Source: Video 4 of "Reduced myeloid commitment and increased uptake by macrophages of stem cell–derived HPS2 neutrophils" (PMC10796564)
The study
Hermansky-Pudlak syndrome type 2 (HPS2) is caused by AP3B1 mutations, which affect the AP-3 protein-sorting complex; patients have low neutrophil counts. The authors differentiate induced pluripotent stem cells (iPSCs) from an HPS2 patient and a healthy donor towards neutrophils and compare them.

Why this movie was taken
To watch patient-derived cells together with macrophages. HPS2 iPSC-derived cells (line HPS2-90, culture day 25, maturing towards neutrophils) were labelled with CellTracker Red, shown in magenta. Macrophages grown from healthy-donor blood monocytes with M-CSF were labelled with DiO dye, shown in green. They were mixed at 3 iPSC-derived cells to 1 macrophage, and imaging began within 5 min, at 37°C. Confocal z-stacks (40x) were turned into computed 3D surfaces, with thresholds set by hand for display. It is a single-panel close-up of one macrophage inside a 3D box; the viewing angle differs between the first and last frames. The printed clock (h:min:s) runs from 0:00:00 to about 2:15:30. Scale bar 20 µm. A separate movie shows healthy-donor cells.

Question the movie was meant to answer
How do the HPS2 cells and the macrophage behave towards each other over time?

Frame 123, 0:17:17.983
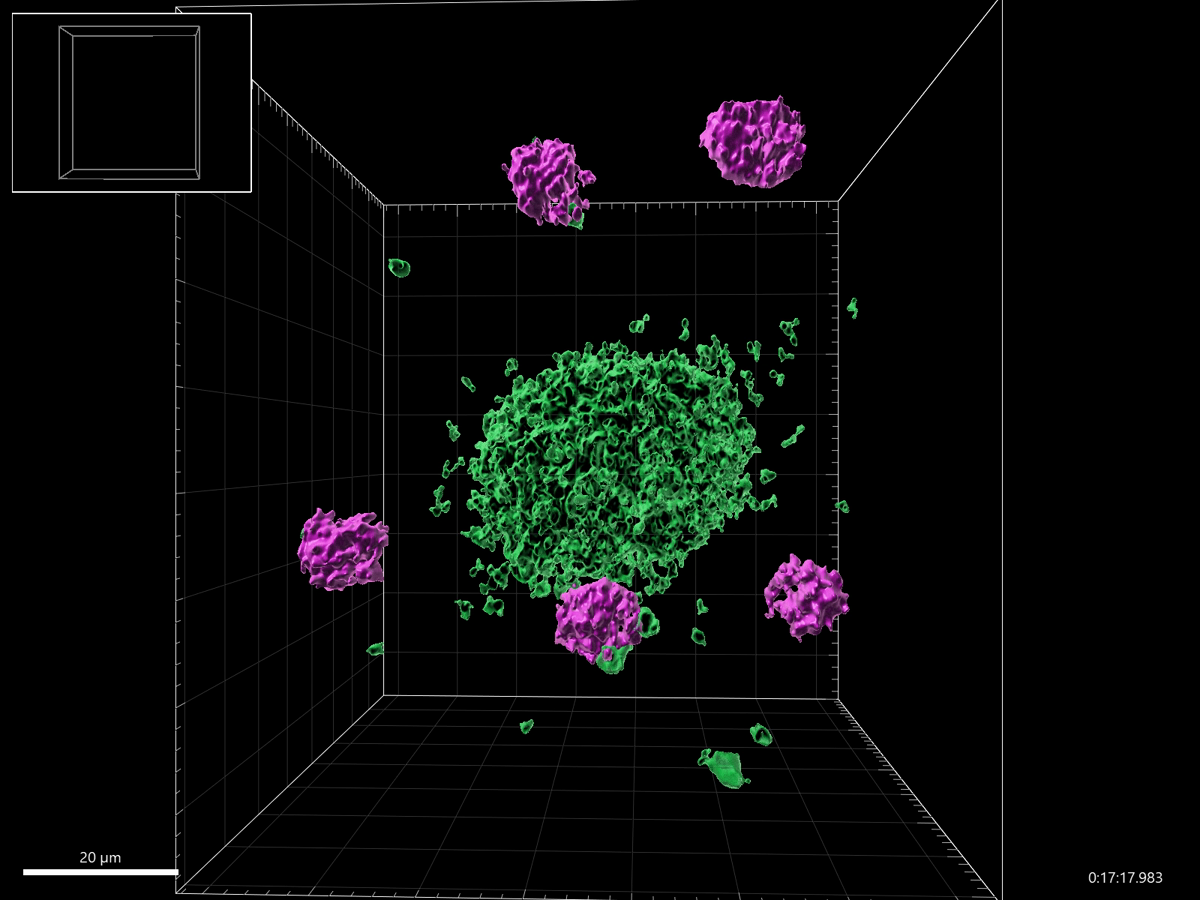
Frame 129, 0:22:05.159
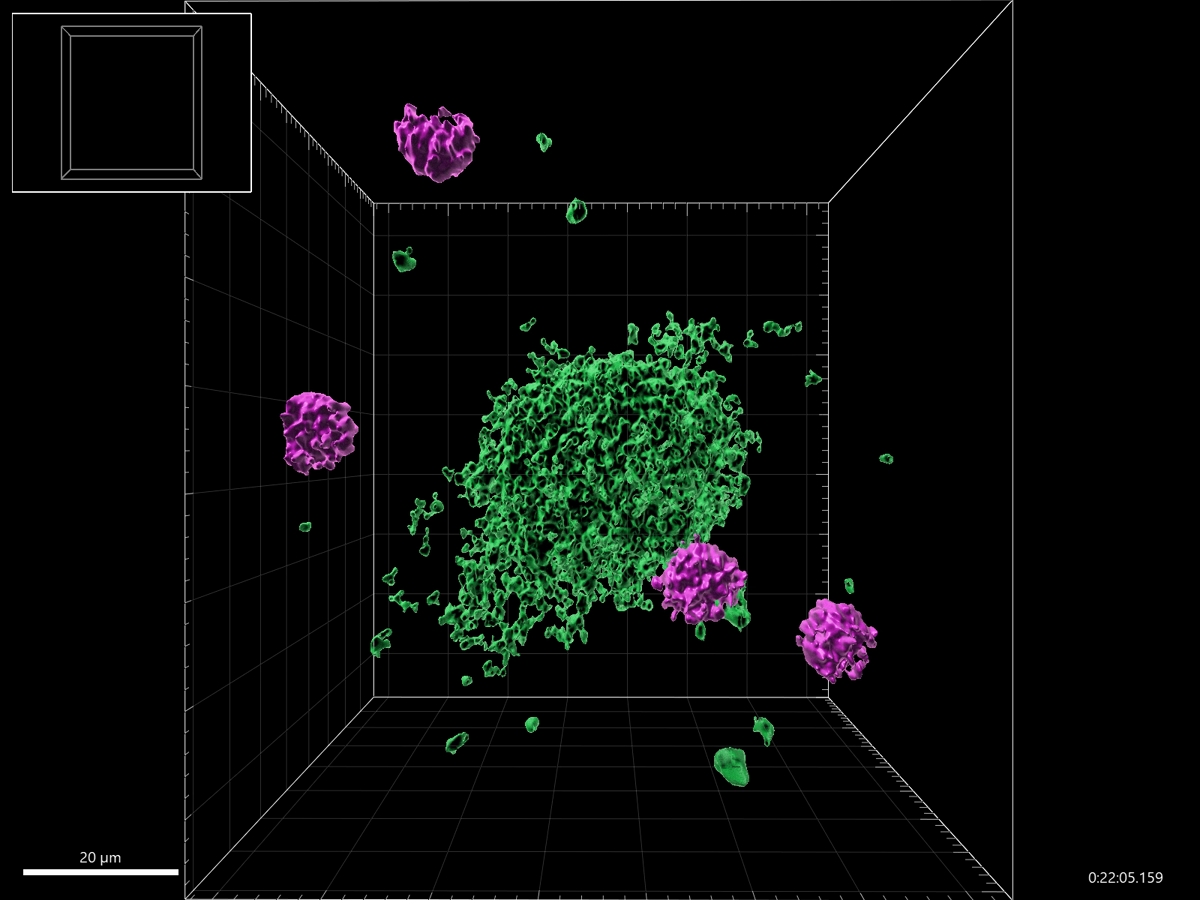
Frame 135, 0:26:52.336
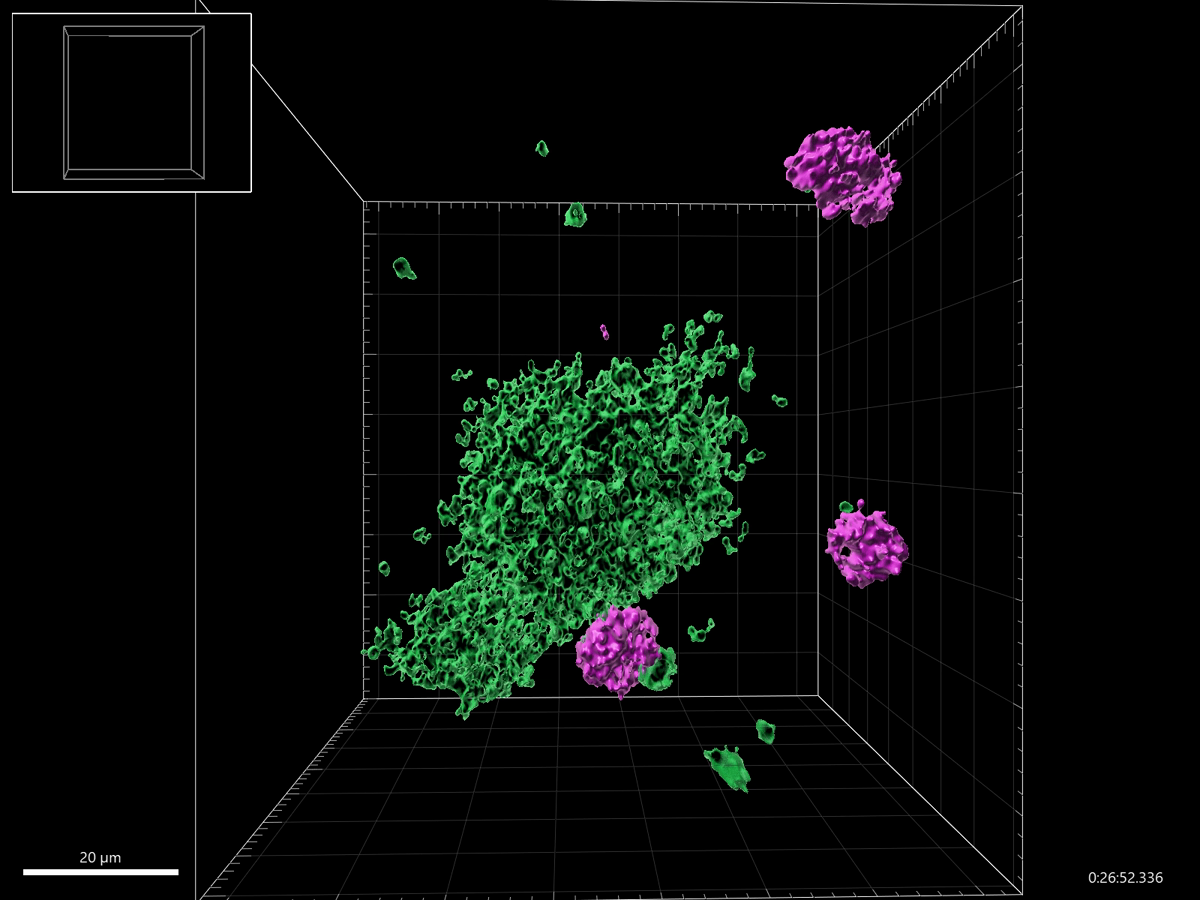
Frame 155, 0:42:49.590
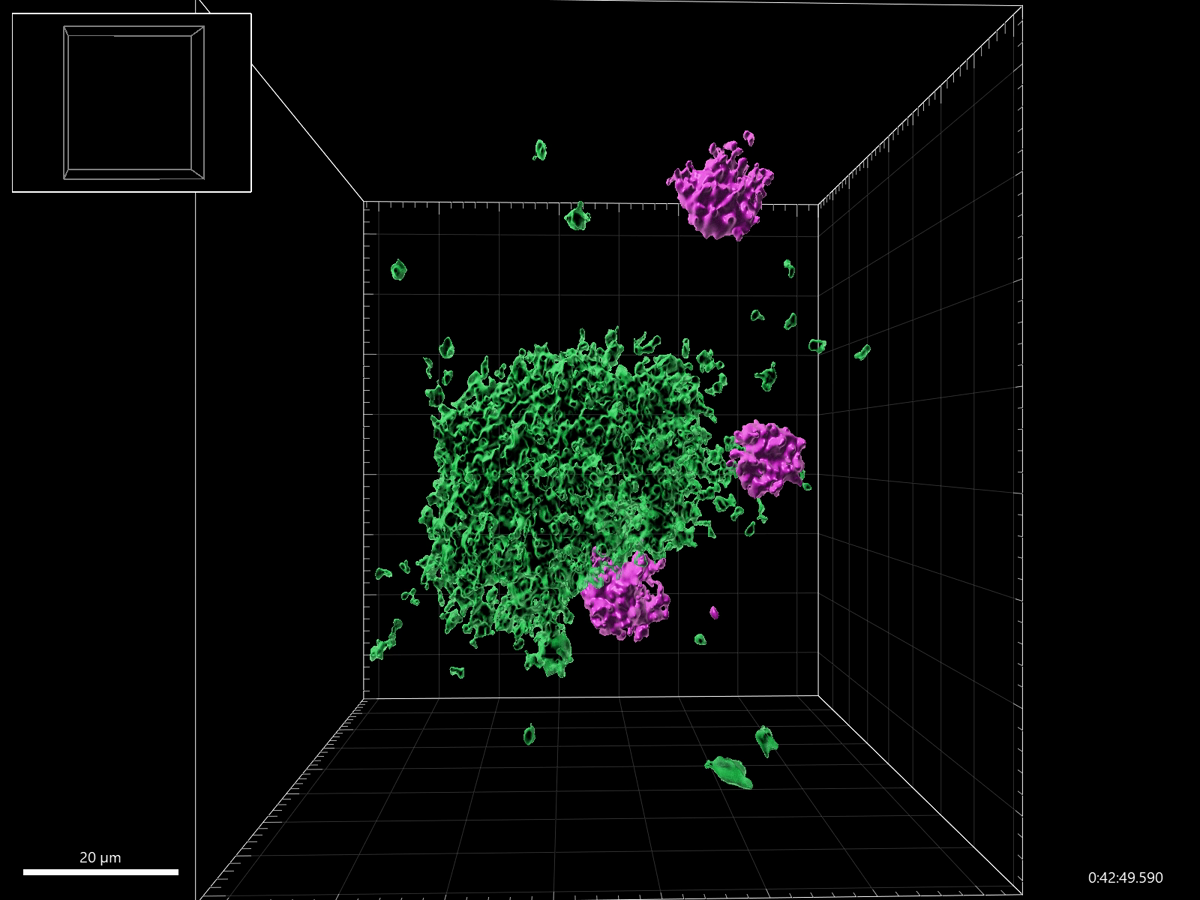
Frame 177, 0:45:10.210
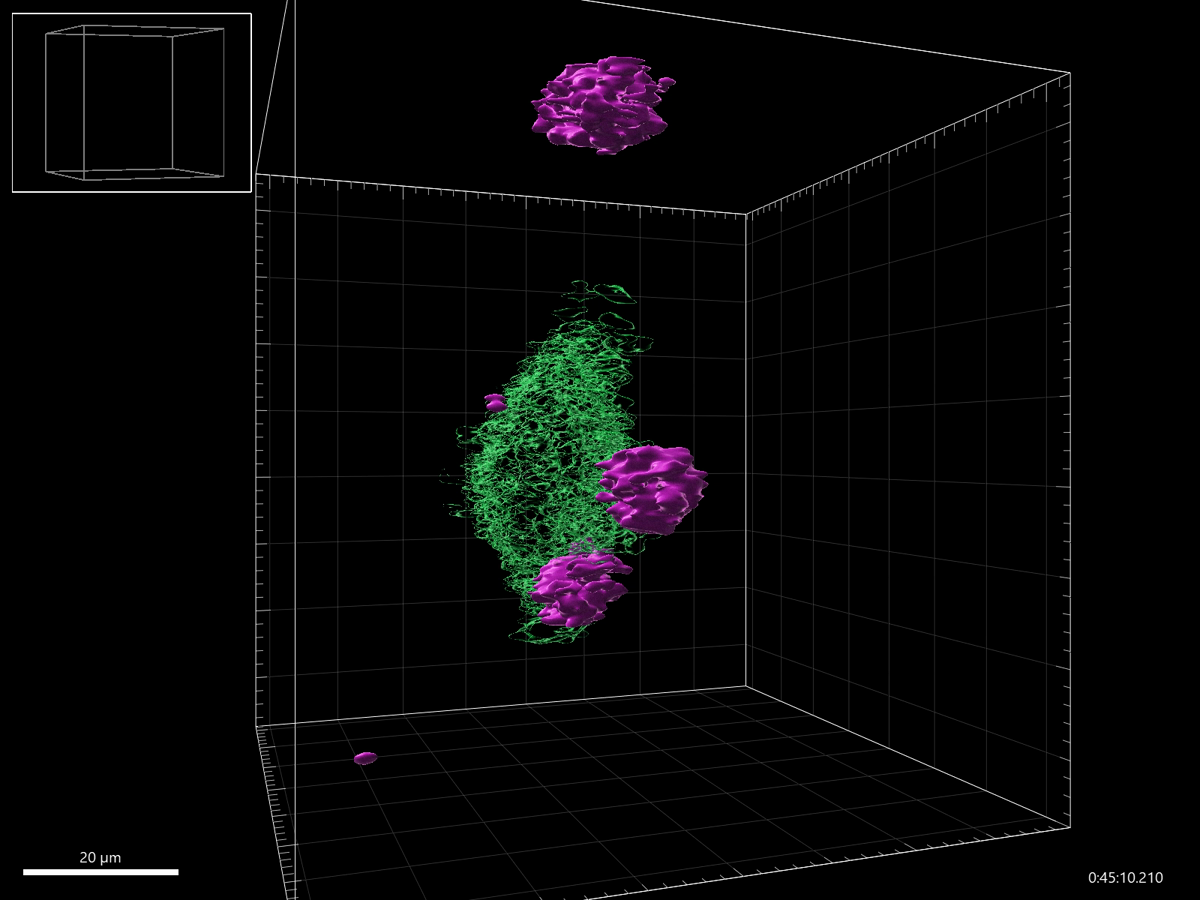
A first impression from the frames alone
Slow, stepwise and selective uptake: about an hour of contact, a stalled partial cover, then rapid entry. Frames: one HPS2 cell reaches the margin by about 0:17, is lodged by 0:43-0:45 and partly covered at about 0:56. It makes little headway until about 1:14, then lies mostly within the mesh by 1:19. The flank cell follows the margin for about a quarter of an hour and leaves. Established: phagocytic cups usually close within minutes once engaged. Inference: the long delay suggests a stalled cup or a late change in the target's surface signals, such as phosphatidylserine exposure or loss of CD47, rather than simple collision-limited uptake. One event cannot give a rate.

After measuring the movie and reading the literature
Macrophage takes in patient cell slowly, in steps
In one event in one movie, a macrophage touched a patient-derived cell for about an hour, overlapped a little over half of it for some 15 minutes while the cell was stretched, and then drew the rest under its outline within about five minutes; why it waited, and whether the cell was fully sealed inside, was not tested.

This rests on one uptake event in one movie. The tests that would explain it (actin, a sealing assay, annexin V, repeats) cannot be run on surface renderings, so the timing is seen and the cause is not.

The sequence is in the pixels. An HPS2 cell reaches the macrophage margin at about 17 min and stays in contact. Less than a fifth of its outline overlaps the macrophage until 54 min. Overlap climbs to about 0.6 by 59 min, holds to 68 min, falls to 0.44 at 72 min, and goes from 0.47 to 1.00 between 73 and 77 min. The curve survives changes in smoothing, debris does not drift, and the macrophage stays put while the target moves inward. Sampling is about 90 s and frame-to-frame noise about 0.1.

Two details alter the reading. The plateau is not idle: the target stretches to an axis ratio of up to 2.9, trails fragments, slides along the margin and partly backs out. And depth counts against certain enclosure: at 1:30 the target is within the outline but near the dish-facing side, with less green over it from below than from above. An unsealed basal pocket is not excluded, though the target is central by 2:15.

Selectivity is not supported: the flank object touches for about 25 min and may not be one cell.

The other movies give no repeat (0 of 3). A WT clump in Video 3 stays at or near the macrophage without entry; the one HPS2 group I followed in Video 2 has long contact, balloons and is not eaten. Long contact is neither limited to HPS2 nor enough for uptake. One WT object scored fully inside in a single sample by projection, a warning about this measure.

I favour mechanically limited engulfment of a soft cell, at somewhat under even odds. The nearest paper, PMC8585483, reports macrophages squeezing soft beads, with failure or sudden completion; PMC7948798 reports slow or stalled sinking of pinched red cells. Both describe faster uptake than this. A late surface signal is possible but unmarked; the authors report that caspase inhibition did not stop uptake.

The source paper shows stills of such an uptake in Fig 3D and told reviewers they are definitive proof; I found no timing, plateau or deformation there. What is new is the time course of one event, a known kind of slow phagocytosis in a new cell pairing.

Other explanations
1. Sliding or crawling under or into a basal fold, sealed late or never (~28%). For: at 1:30 the target lies toward the flat side, little covered from below, and is elongated along the margin. Against: in side views some green lies basal to it, and it is central by 2:15. A porous DiO mesh cannot decide. Raw optical sections would; they are not available.
2. Late change in the target, such as phosphatidylserine exposure, CD47 loss or death (~17%). For: HPS2 cells in Video 2 balloon late. Against: no marker here; the authors say caspase inhibition did not stop uptake in culture; the ballooned cells were not eaten.
3. Threshold or projection effects making the steps (~10%). For: a WT object in Video 3 frame 125 scored 1.00 inside in a single sample, so silhouette overlap alone is not uptake. Against: three radii agree, the fiducial is stable, and overlap here lasts an hour and holds in rotated views.
4. Selection of one cell over another: not supported. Flank-cell identity is unsure, and 1 pair cannot show choice.

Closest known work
Nearest: PMC8585483 (opened, passages). Soft IgG beads squeezed by macrophages; partial-eating ~14% and popping ~24% of events, with sudden release or sudden completion. Same: deformation, failed progress, abrupt finish. Differs: opsonized beads, normal uptake ~3 min, actin imaged.
PMC7948798 (opened, passages). Complement-receptor sinking takes 10-25 min through a restricted orifice with hourglass red cells, sometimes stalled; Fc-receptor cups 2-3 min. Same: slow or stalled entry of a deformed target. Differs: opsonized red cells, mouse macrophages, sinking clearest without Syk or ITAM adaptors.
PMC5617392 (opened, passages): anti-CD47 time-lapse of live lymphoblasts being engulfed; no half-cover kinetics in those passages.
PMC10582093 (abstract only): CD47 reverse signalling delays phagocytosis.
PMC7612538, PMC9674339 (abstracts only): in vivo efferocytosis heterogeneity and rate.
Left as new: the timing of one human HPS2 cell entering one donor macrophage. One search found no other paper on this pairing.

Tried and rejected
A first segmentation run returned nothing and was rewritten. Drift and smoothing radius were tested as causes of the steps and rejected. Video 2 was searched for further timed uptakes at three sites: none clear. A Video 1 WT cell seen over a macrophage at frame 180 had left by frame 190. Searches did not return a two-stage or bottleneck engulfment paper, so none is cited. Not testable here: sealing, target viability, surface signals, macrophage actin, rates.

